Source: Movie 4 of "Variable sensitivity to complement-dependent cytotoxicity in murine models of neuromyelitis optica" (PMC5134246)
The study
The authors test how mouse neurons, astrocytes, mature oligodendrocytes and oligodendrocyte progenitors respond to human serum, used as a source of human complement, with or without an antibody against aquaporin-4 (AQP4), a water channel on astrocytes. They use pure cultures, mixed cultures and brain slices as models of neuromyelitis optica.

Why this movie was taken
It is the antibody-plus-complement condition in mixed neuroglial cultures from cortex of newborn PLP-eGFP mice, treated with anti-AQP4 recombinant antibody #53 plus 5% human complement; Movie 3 shows complement alone. Single panel, IncuCyte, 10x objective. Grey: phase contrast, all cells. Green: eGFP, oligodendrocyte progenitors and differentiated oligodendrocytes. Red: DRAQ7, nuclei of dead cells. The pin "A" marks an area singled out by the authors. Scale bar 200 µm; field 1.24 x 0.84 mm. The printed clock runs from day 0, 0:00 to day 2, 21:40 (legend: 66 h, images every 15 min; the file has only 70 frames, so the frame spacing must be read from the clock).

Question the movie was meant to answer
Which cells, if any, die under this treatment, when and where, and how does the culture change over about three days?

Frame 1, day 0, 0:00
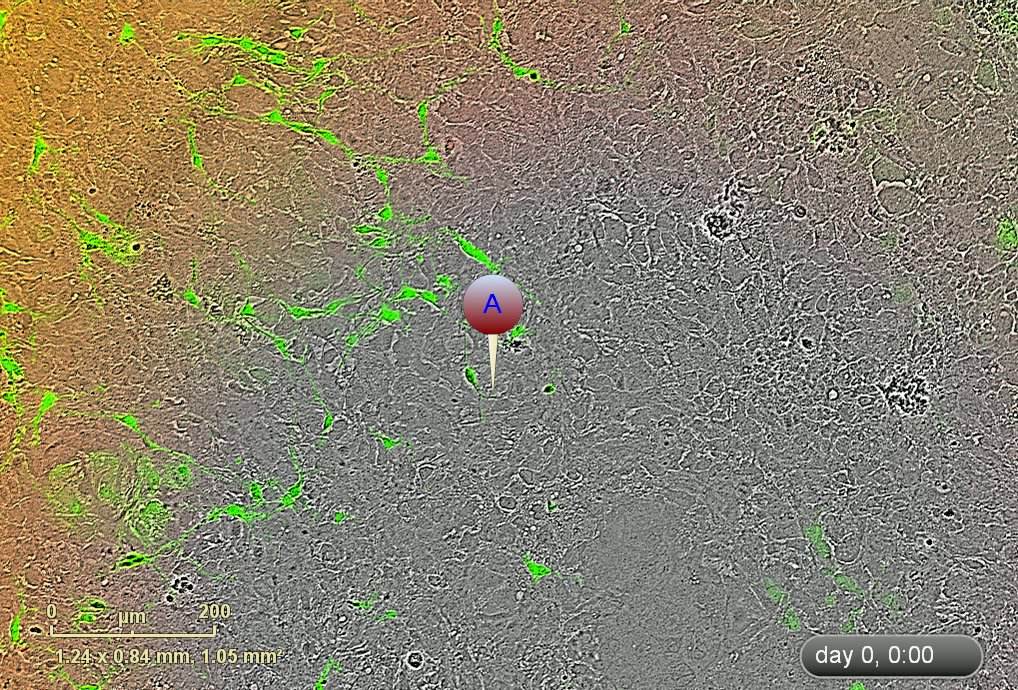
The culture is a living glial carpet at the start of a complement attack, with no clear sign of killing yet. Its confluent, unlabelled bed should be mostly astrocytes, with neurons and microglia probably mixed in, though phase contrast alone cannot assign each cell. Astrocytes normally clear potassium and glutamate, move water through AQP4 and support their neighbours.

The eGFP-positive oligodendrocyte-lineage cells lie on this bed, mostly in one half of the field. Many have small bodies and two or a few long processes, as progenitors or early differentiating cells do; a few lacy, spread profiles near the scale bar probably belong to more mature cells making membrane sheets.

Antibody #53 should bind astrocytic AQP4 and recruit C1q, starting the classical cascade that ends in membrane attack pores. DRAQ7 enters only cells with a breached membrane, so it will report lytic death. Oligodendrocytes lack AQP4, so their loss would imply bystander injury, lost astrocyte support or direct complement sensitivity.

For now the bed is continuous, eGFP cells keep their cytoplasm and processes, and no distinct DRAQ7-positive nuclei stand out; the diffuse haze at one side is uneven background, not death. The few dark, granular clumps are probably debris or cell aggregates that predate the attack.

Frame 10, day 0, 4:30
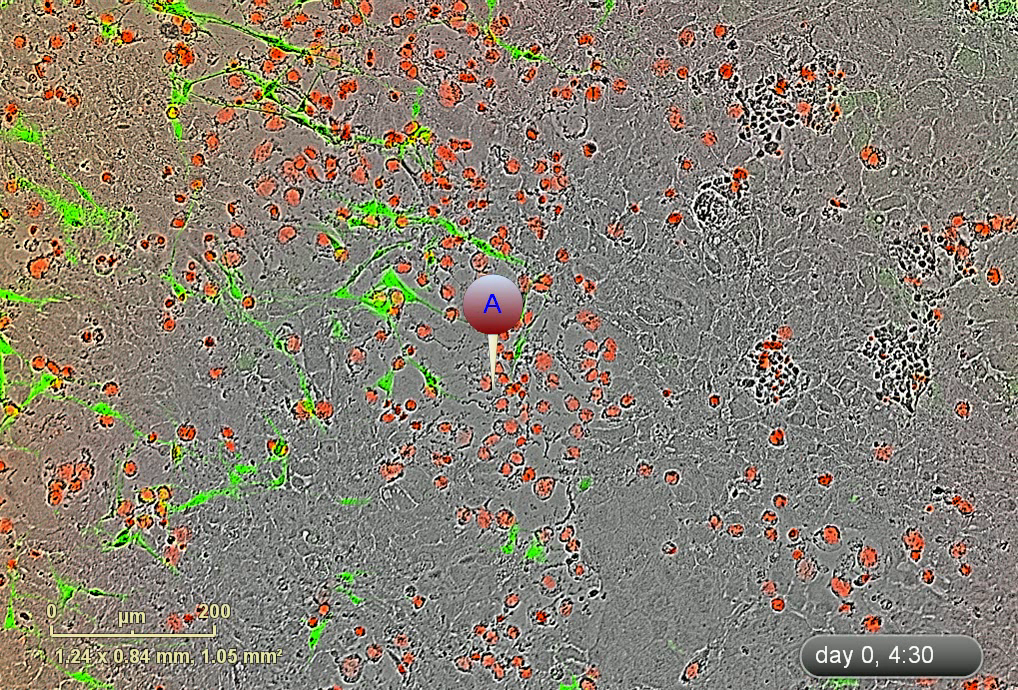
Complement is lysing the eGFP-negative bed: about 45 DRAQ7-positive nuclei appear by 0:30, 140 by 1:00 and 330 by 4:30. Such early membrane failure fits antibody-driven pore formation on AQP4-bearing astrocytes; in rat cultures the same antibody plus complement killed over 60% of pure astrocytes in 2 h, and also neurons lying near them (PMC6198534). Phase contrast alone cannot exclude neurons or microglia among the dead here. Many nuclei start small and compact, then swell and pale, as expected of osmotic lysis rather than apoptosis.

Around A the bed itself is destroyed. Its cell outlines crumble by 1:30, and by 4:30 corpses with shrivelled remnants sit in smooth patches roughly 100 µm across, so a focal area of the carpet has been stripped or thinned. Death is sparser in the opposite half, where the carpet persists, perhaps reflecting local AQP4 levels.

Most process-bearing eGFP cells survive, shifting and thickening their processes; a few overlap DRAQ7 nuclei, by death or mere contact. The lacy eGFP sheets near the scale bar are gone by 0:30, and the faint profiles in the opposite lower corner mostly by 2:30, with DRAQ7 nuclei now there, suggesting mature oligodendrocytes are more vulnerable than progenitors.

Correcting my first note, the granular clumps are not static debris: they enlarge, and new ones form within the first 1–1.5 h. They consist of many small phase-dark cells, most still excluding DRAQ7, so they may be living cells drawing together as well as cells collapsing.

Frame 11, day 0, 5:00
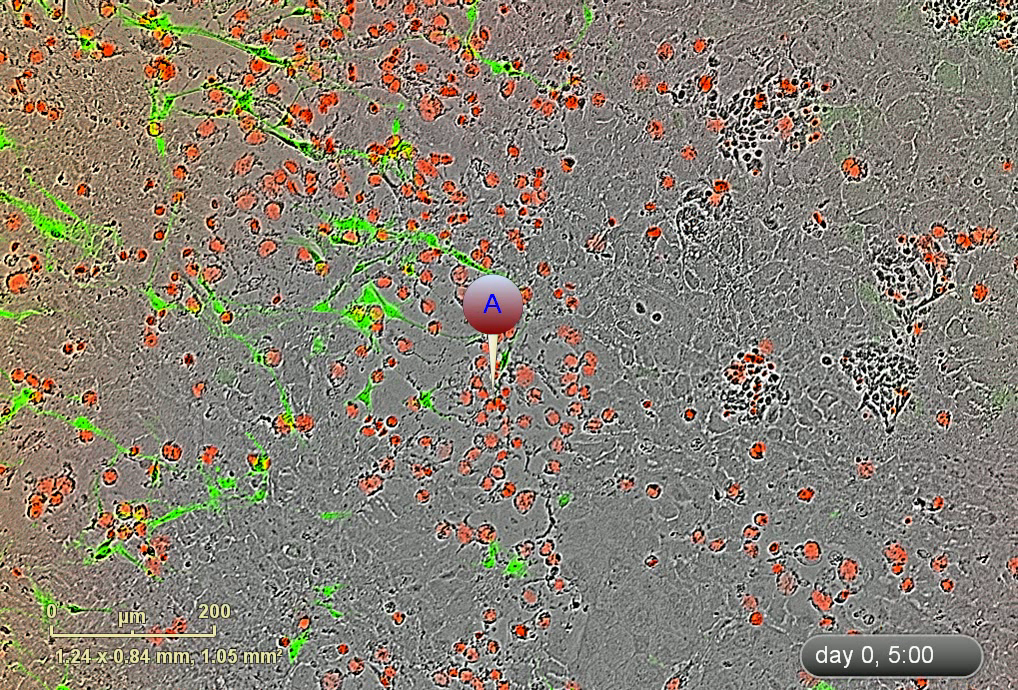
The killing appears to have slowed. Over this half hour nearly all DRAQ7-positive nuclei are the same ones, in the same places relative to their neighbours, with few clear additions. The first wave has probably used up the most susceptible cells, though complement consumption could also contribute.

The surviving oligodendrocyte-lineage cells remain active. Below and left of A, an elongated eGFP cell loses the thin process that linked it toward the large triangular eGFP cell, and its body gathers into a compact star about 20 µm farther away. With eGFP still bright and short processes extended, this looks more like the process retraction and body movement of a motile progenitor than collapse, though stress or the loss of supporting cells may have prompted it.

The triangular cell itself keeps bright eGFP despite two overlapping DRAQ7 nuclei. A lysed cell should leak soluble eGFP, so these nuclei probably belong to dead neighbours, favouring contact over death here.

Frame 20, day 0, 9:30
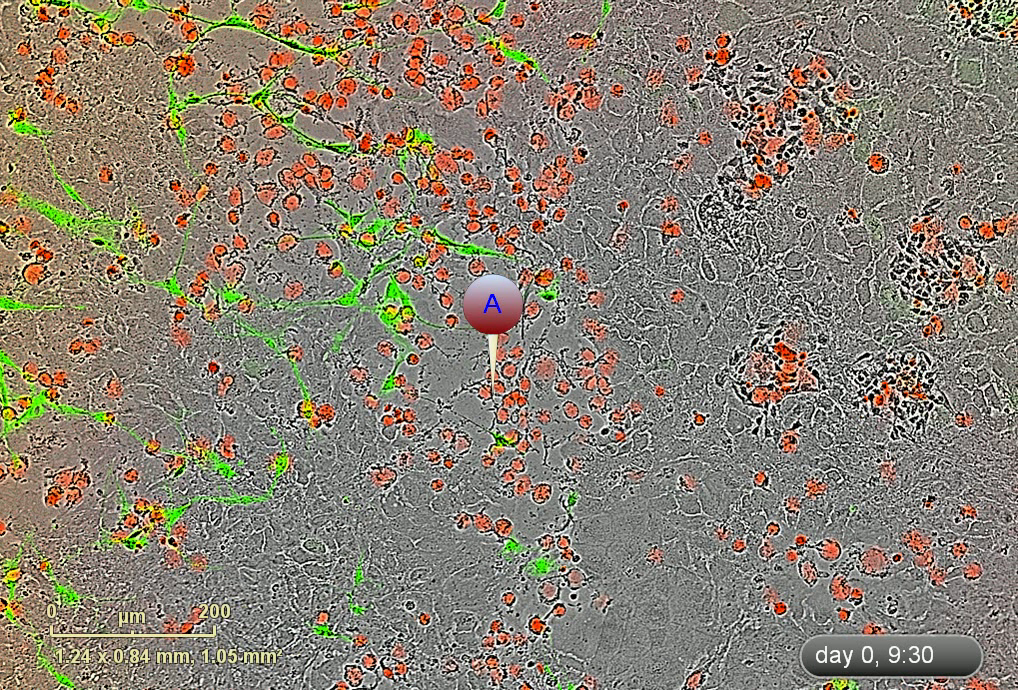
Lysis of the flat bed stays slow, and the clearest new death is inside the granular clumps of the opposite half. DRAQ7-positive nuclei build up within three of them, swollen and pale among many small phase-dark cells that still exclude the dye. The clumps are therefore a mixture of dying and probably living cells, perhaps neurons or gathering microglia, and not simply collapsing cells. Elsewhere most dead nuclei are the earlier ones, still in place, and much unlabelled bed between the clumps excludes the dye.

The oligodendrocyte lineage mostly survives among the corpses, keeping eGFP and remodelling processes. The star-shaped cell creeps toward A across a stripped patch, then moves fastest between 8:00 and 9:30, ending just below the pin tip, roughly 90 µm away. Another slender cell beside the pin moves the opposite way and becomes compact. Such shape-changing migration is typical of progenitors and needs an intact cell, supporting resistance to this dose.

Protection is probably incomplete: left of A, above the triangular cell, a curved eGFP cell shrinks around 7:00 to a remnant over a DRAQ7-positive nucleus, suggesting delayed death, although retraction beside a dead neighbour remains possible.

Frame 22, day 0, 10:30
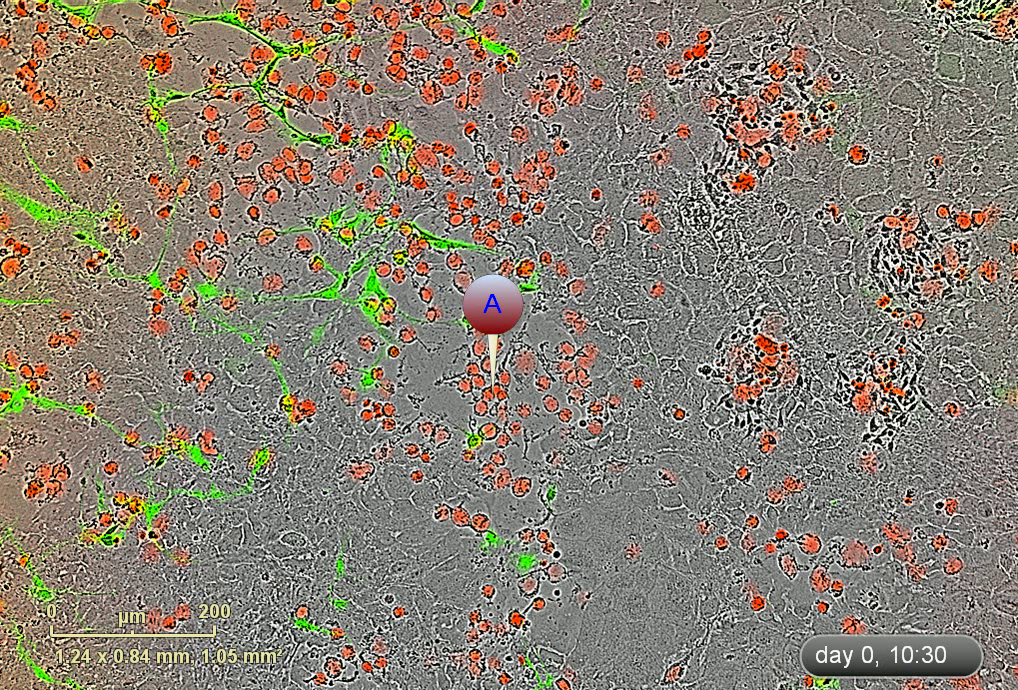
The culture is in a slow phase of injury: the first lytic wave has left a stable population of corpses, and much of the unlabelled bed outside the stripped patches around A still excludes DRAQ7. Almost every dead nucleus can be matched to the same neighbours across this hour, and additions are few, mainly within the clumps. This fits a spared fraction or weakened complement, but cannot separate them.

Surviving eGFP cells remodel modestly. The triangular cell keeps bright cytoplasm and its long thin process. Below it, a trailing eGFP cell becomes more compact beside a DRAQ7-positive nucleus. The formerly star-shaped cell below A loses its visible fine process and rounds up, moving only about 10 µm; this could be a pause in migration or early stress, and retained eGFP argues against completed lysis.

The field shifts about 25 µm beneath the fixed pin, but the cell's earlier journey of roughly 90 µm holds when measured against neighbouring dead nuclei, so it was real migration.

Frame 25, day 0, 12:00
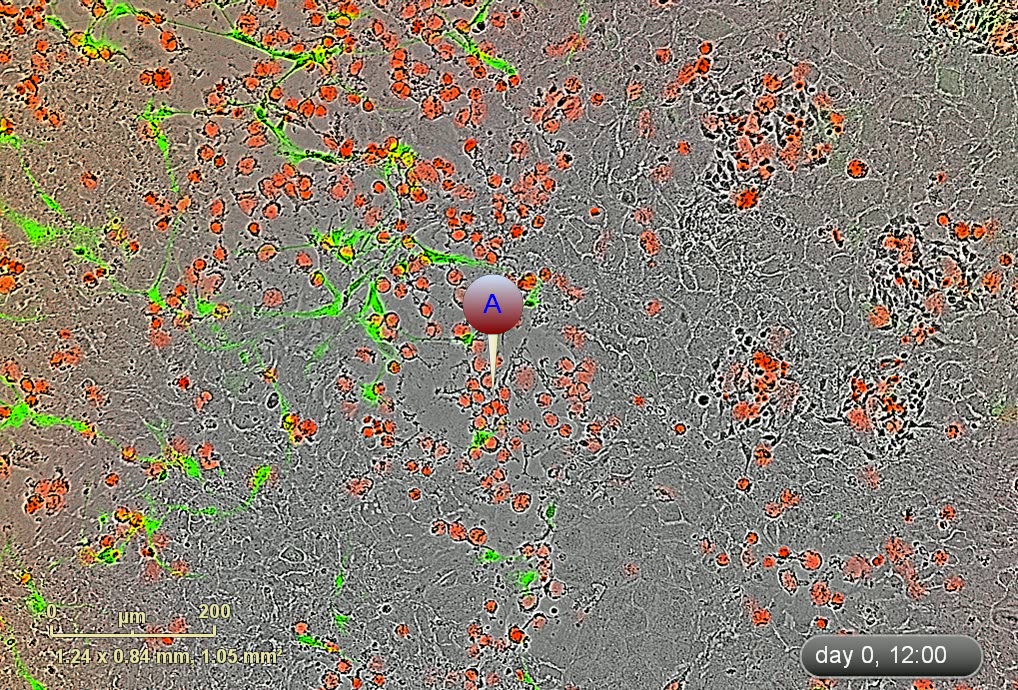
Surviving oligodendrocyte-lineage cells are still reshaping themselves among the corpses, while the flat bed undergoes little new lysis. Most DRAQ7-positive nuclei keep the same neighbours once the small downward shift of the field is allowed for. The clumps of the opposite half are the exception: the DRAQ7-labelled area within them grows by about 14%, so slow death, or further swelling of nuclei already breached, continues there.

Above and left of A, a slender eGFP cell progressively broadens into a spread lamella. To the left of the triangular cell, another shows finer, more branched eGFP processes. Such extensions probably require working actin and an intact membrane, so they argue against ongoing lysis, although spreading could be a response to space or loss of contact left by dead neighbours.

The cell below A, which I left as paused or stressed, now spreads again with bright eGFP and shifts roughly 20 µm toward A relative to nearby nuclei, favouring a pause. The triangular cell keeps its eGFP beside the same two dead nuclei, supporting contact rather than death.

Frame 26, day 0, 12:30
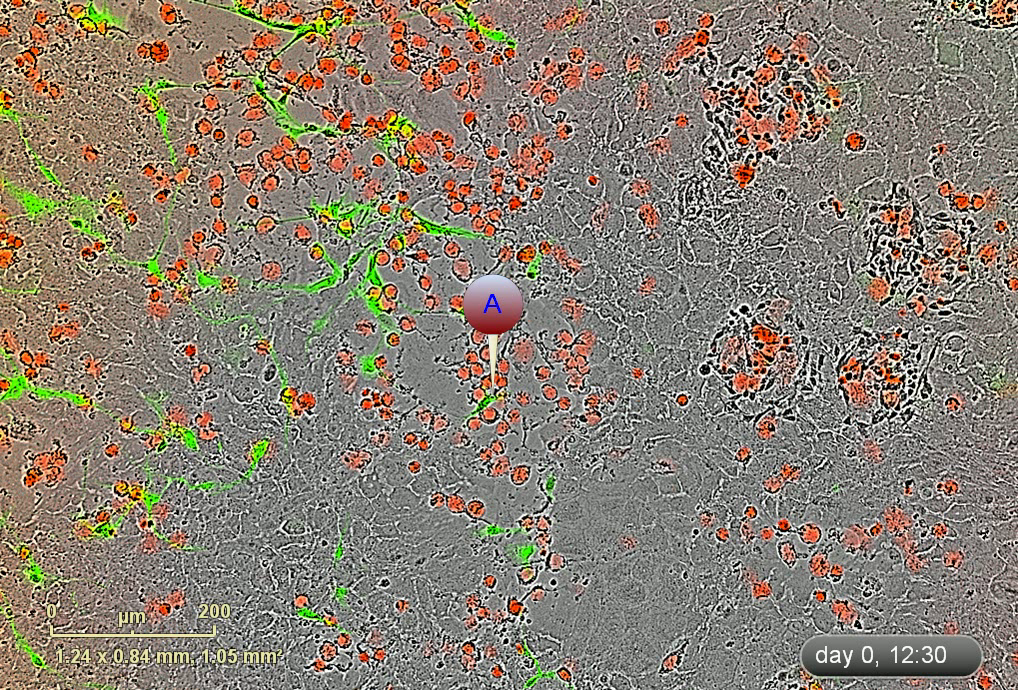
The spared oligodendrocyte-lineage cells keep reshaping themselves, while lysis stays nearly stopped. Once the roughly 30 µm upward shift of the whole field is discounted, the DRAQ7-positive nuclei match the same neighbours, with no convincing additions around A or across the flat bed. The clumps also hold about the same dead nuclei.

The clearest response is in the eGFP cell just below A, which turns from a compact, spread shape into a slanting spindle about 50 µm long, stretched between corpses. Its body hardly moves relative to the adjacent dead nucleus, so it has repolarised in place, not crawled toward the pin. A switch this quick between spread and bipolar shapes probably needs working actin and adhesion, again favouring a motile progenitor over a dying cell.

The triangular cell, its long process and the branched processes to its left persist with little change. They remain intact about twelve hours into treatment, though this does not show whether complement is exhausted or these cells resist it.

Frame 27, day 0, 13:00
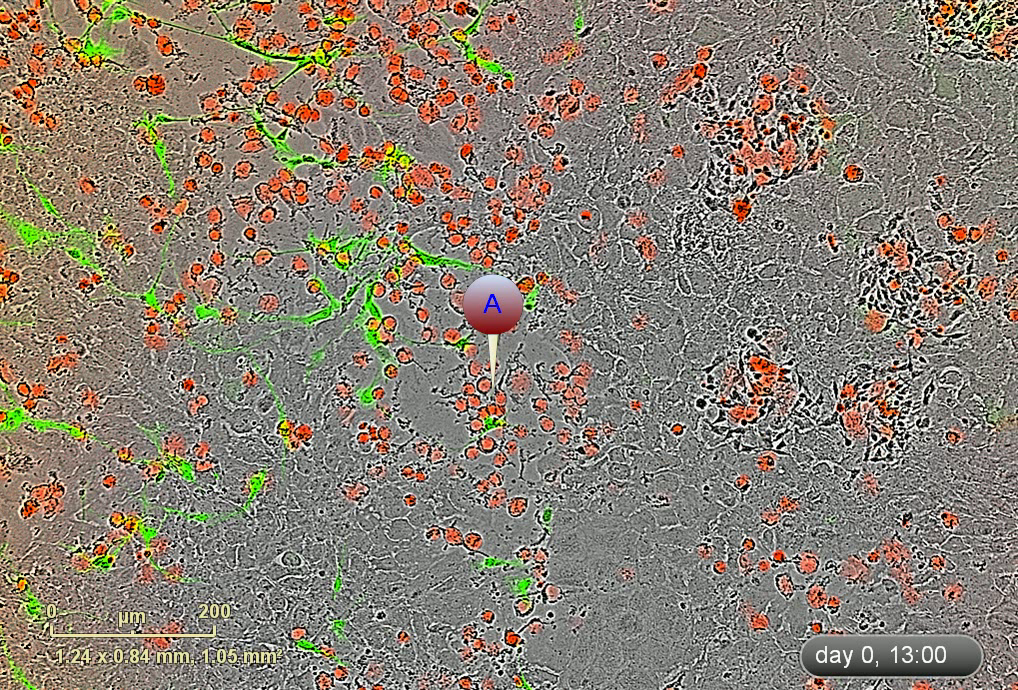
The oligodendrocyte-lineage cell just below A has moved its body forward, which fits stepwise migration. Its slanting spindle gathers into a compact, bright eGFP body on the upper side of the nearby DRAQ7-positive nucleus, about 20 µm farther into the cluster of corpses, with a thin tail left behind. In other systems, progenitors often extend a process first and then pull the cell body after it by actomyosin contraction. The 12:30 spindle was probably that extension phase, although recoil from a lost attachment could look similar. Retained eGFP argues against lysis.

Little else changes. After discounting a downward field shift of nearly 40 µm, the DRAQ7-positive nuclei keep their neighbours, with no convincing additions in the bed or clumps. The triangular cell and its branched neighbours keep their shapes, and eGFP profiles newly exposed beside the pin and at the upper edge are not new cells. Movement is therefore local to one cell, while killing remains nearly stalled.

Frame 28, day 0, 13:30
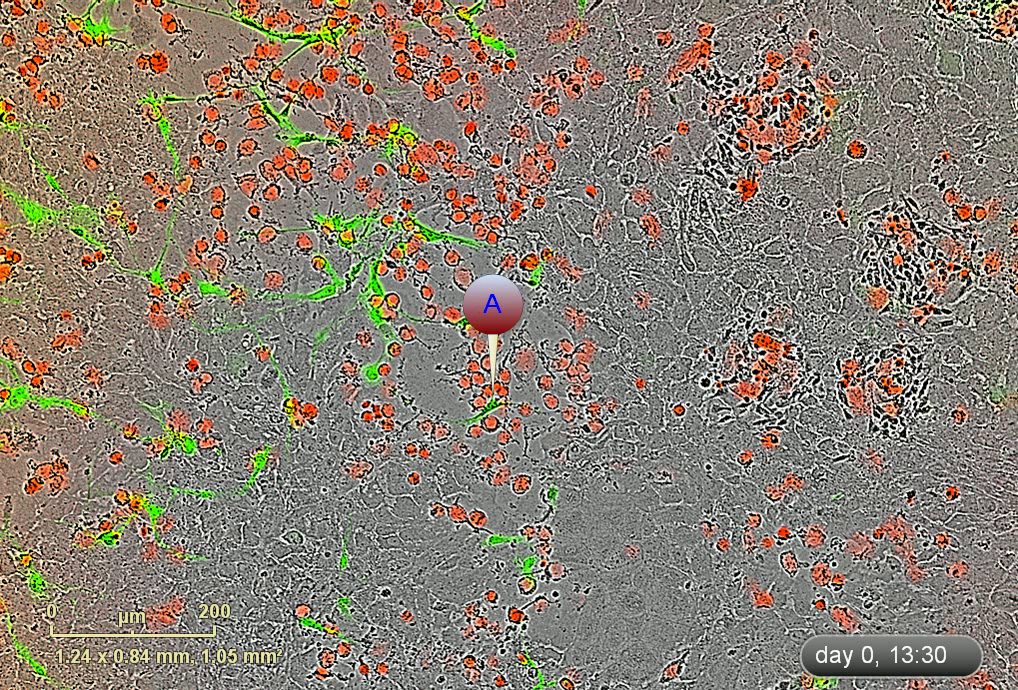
The oligodendrocyte-lineage cell just below A lengthens again instead of continuing forward, which weakens my stepwise-migration reading. After the roughly 25 µm upward field shift is discounted, its compact eGFP body becomes a slanting spindle about 50 µm long, refilling the line of the tail it left at 13:00. A thin process runs from its opposite end. Its centre slips back nearly 20 µm, undoing the previous advance. The last three images therefore better fit a progenitor oscillating between contracted and bipolar shapes, probably probing a path hemmed in by corpses, although the contraction could still be part of a stalled step. Repeated, reversible shape change with bright eGFP argues against lysis.

The cell hanging below the triangular cell's group looks slightly rounder at its tip but stays connected and eGFP-positive, too little to call injury. DRAQ7-positive nuclei keep their neighbours, with no convincing additions in the bed or clumps, so killing remains nearly stalled.

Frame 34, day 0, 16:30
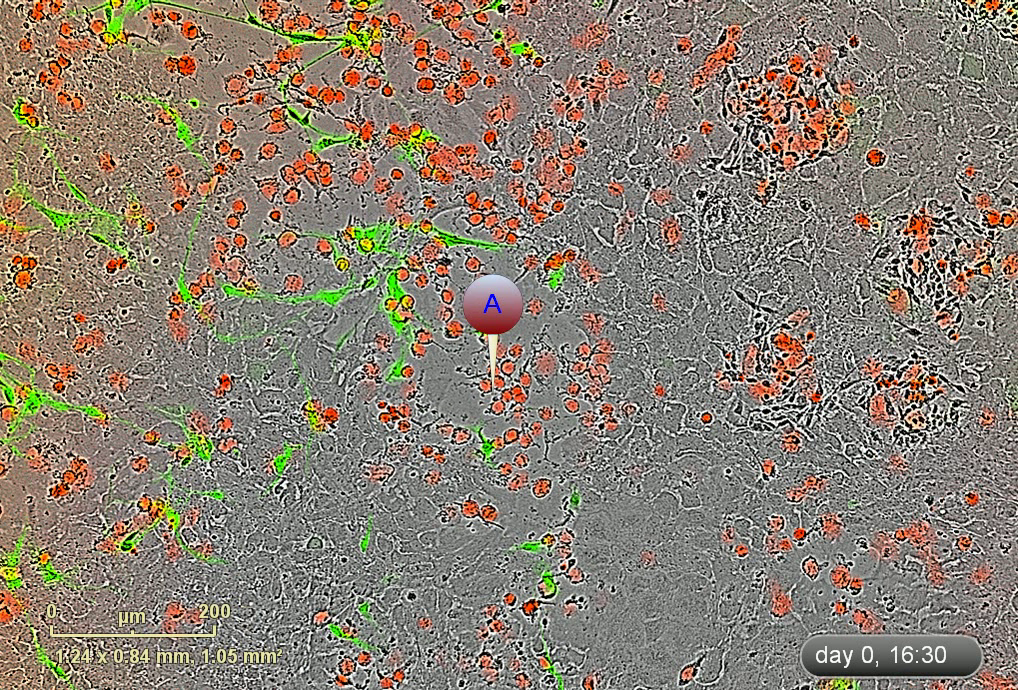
The oligodendrocyte-lineage cells use this lull in killing to relocate. The cell below A stops flexing: its spindle thickens by 14:30, rounds up by 15:00, then leaves the corpses along its lower end, finishing about 40 µm away from the pin-side nuclei as a small branched star. My reading of a cell oscillating in place no longer holds; it was probably probing before repolarising and reversing.

Left of the triangular cell, an eGFP body slides about 25 µm outward along its process, half of it in the first hour. The hanging cell keeps its connection and bright eGFP, again arguing against injury.

Beside the triangular cell, a compact, phase-dark, unlabelled profile appears among corpses around 14:30 and changes shape. It could be a microglial cell handling debris or another collapsing cell; no marker distinguishes them.

DRAQ7-positive nuclei in the flat bed mostly keep their neighbours, whereas the labelled area in the upper clump grows by roughly a fifth, suggesting that slow death continues there. At the two lower clumps, slender phase-dark cells that exclude the dye now reach out beyond the rims, so these clumps contain motile living cells, perhaps microglia or migrating neurons.

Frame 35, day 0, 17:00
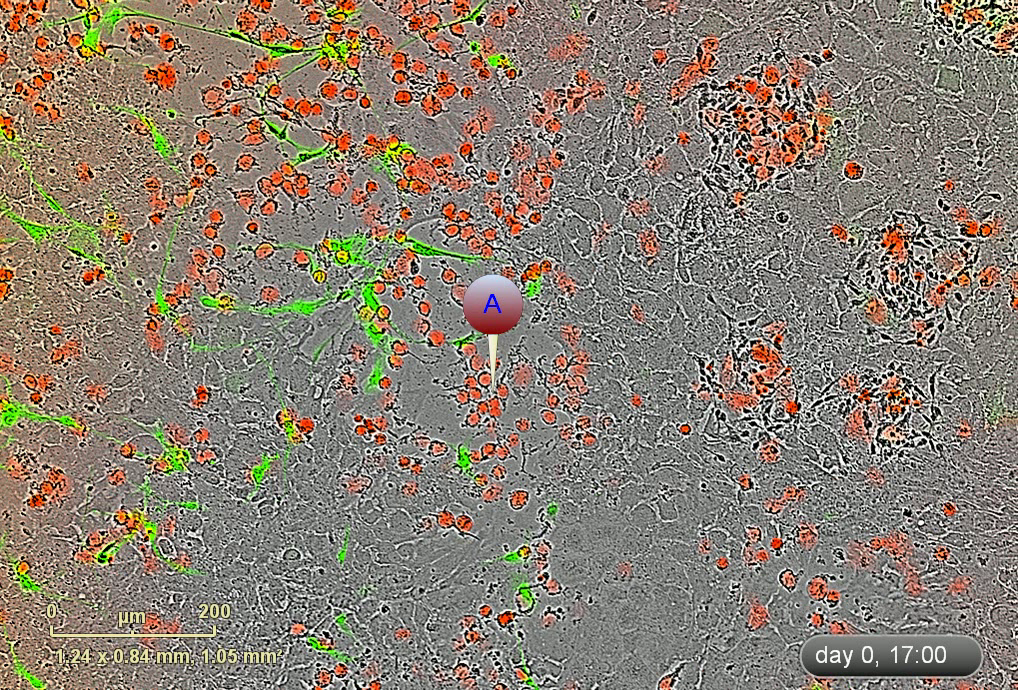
Neither the killing nor the surviving cells' rearrangement advances much over this half hour. After the whole field's shift of about 30 µm is discounted, DRAQ7-positive nuclei keep their neighbours in the flat bed and clumps, with no convincing additions. The slow death I suggested in the upper clump therefore does not measurably progress here.

The cell below A pauses after its reversal: its small branched body gathers slightly but stays beside the same dead nuclei, its eGFP still bright. The triangular cell and the hanging cell also hold position. The body sliding along its process is the exception, creeping or stretching another 10–15 µm outward, so it moves on its own schedule while its neighbours rest.

The eGFP profile now showing at the pin's left edge was mostly hidden before and is not a new arrival. A thin process seems to link it, past dead nuclei, to the hanging cell's group, perhaps a surviving contact, although one frame cannot show whether it just grew or whose it is.

